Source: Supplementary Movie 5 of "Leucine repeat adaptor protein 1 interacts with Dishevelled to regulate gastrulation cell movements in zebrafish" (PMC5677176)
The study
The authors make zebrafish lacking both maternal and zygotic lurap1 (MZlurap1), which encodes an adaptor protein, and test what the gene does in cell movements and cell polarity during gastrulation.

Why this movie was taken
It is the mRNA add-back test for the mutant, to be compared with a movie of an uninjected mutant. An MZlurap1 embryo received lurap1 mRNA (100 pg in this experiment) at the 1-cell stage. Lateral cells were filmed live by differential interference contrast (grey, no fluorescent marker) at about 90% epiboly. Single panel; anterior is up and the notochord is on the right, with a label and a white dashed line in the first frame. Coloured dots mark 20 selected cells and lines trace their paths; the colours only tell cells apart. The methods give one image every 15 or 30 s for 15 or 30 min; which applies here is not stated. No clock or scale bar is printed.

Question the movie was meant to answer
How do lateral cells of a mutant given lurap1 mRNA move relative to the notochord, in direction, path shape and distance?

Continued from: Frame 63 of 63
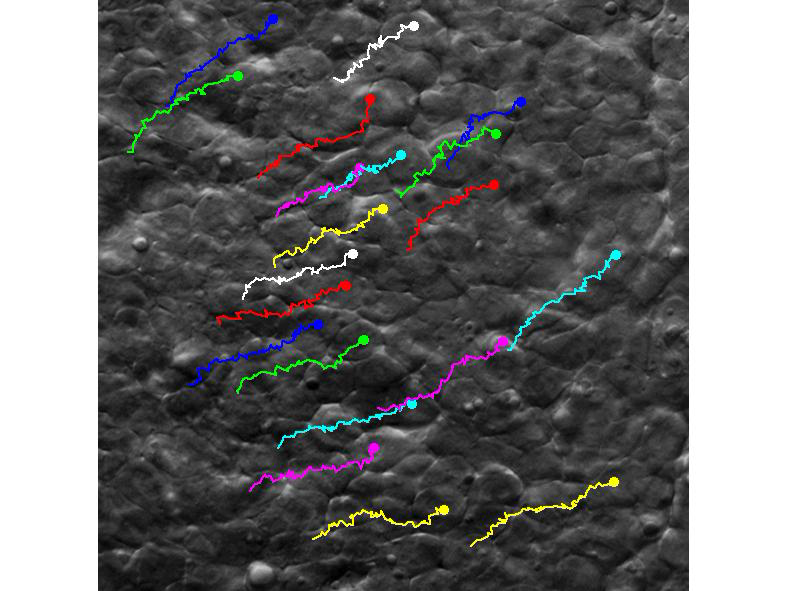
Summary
Lateral cells of the late gastrula normally polarise mediolaterally, pull on one another and converge while the axis lengthens. Here the MZlurap1 cells converge after receiving lurap1 mRNA. The first four frames repeat one image, so the 60 distinct images span about 15 or 30 minutes, depending on the unstated frame spacing.

By frame 15 the paths run medially and anteriorly. By frame 33 posterior cells lead, while inner anterior cells nearly stall medially. Around frames 38–50 several stalled cells resume and lateral cells advance strongly. Cells briefly turn forward together near frame 61, largely with the axial tissue.

By frame 63 all 20 cells have moved medially in the field, by about 1.5 to 3 cell widths, and posterior cells moved farthest. The notochord edge moved the same way, by about 1.5 cell widths anteriorly and nearly 2 posteriorly. True approach therefore averages about two-thirds of a cell width: near zero for the most anterior inner cells, about one for mid-lateral and posterior cells. Lateral cells gained slightly more than inner ones, so the marked region narrowed by roughly 8%.

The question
The movie answers direction and path shape well, and distance only after allowing for movement of the axis. Every tracked cell moves toward the midline and anteriorly along a persistent path (frames 15, 33, 50 and 63). Net displacement is about 0.9 of path length once single-step scatter is smoothed; the finest zigzags probably reflect marking error, because surrounding tissue moves more smoothly. Posterior lateral paths are the most medial; inner anterior, far-lateral and one mid-level inner path are more oblique. On average the forward component matches that of the axial tissue, so it is mostly shared.

The companion movies give the comparison. In the uninjected mutant (Supplementary Movie 2) tracked cells wander: directions scatter about four times as widely, straightness is about 0.66, medial travel is about a third as far, and average approach to the axis is near zero. In wild type (Supplementary Movie 1) directions and straightness resemble the rescue, and cells clearly approach the axis. The injected embryo thus behaves much more like wild type, which supports rescue. It is one embryo each, with image scale and interval not stated, so the extent remains approximate.

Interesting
1. The axial tissue seems to lengthen: its surface moves forward more than a cell width near the anterior end of the field but hardly at all posteriorly. Marked lateral cells spread only about 5% along this axis, not clearly above zero; larger values depend on one cell whose marker turns forward late. The mutant's axial tissue shows a similar forward gradient, so this alone does not report rescue. Confidence is moderate. Membrane labelling and strain maps would test it, including for intercalation.

2. Posterior cells travel farther medially than anterior ones, but the notochord edge does too, so part of the pattern is rotation or shear of the field. Confidence is high for the pattern, low for any regional difference in polarity or traction. Tracking notochord and lateral nuclei together in 3D would separate these.

3. Some cells stall and later recover. The clearest is the inner anterior cell nearest the axis: it gains almost nothing medially from frames 19 to 38, then advances. Surrounding tissue slows with it, so local crowding or tissue flow is at least as likely as intermittent actomyosin traction; uneven mRNA inheritance alone fits poorly with recovery. Several shorter stalls are within marking error. Confidence is moderate for this stall, low for the mechanism. Imaging myosin and membranes, with tagged Lurap1 in mosaic cells, could test it.

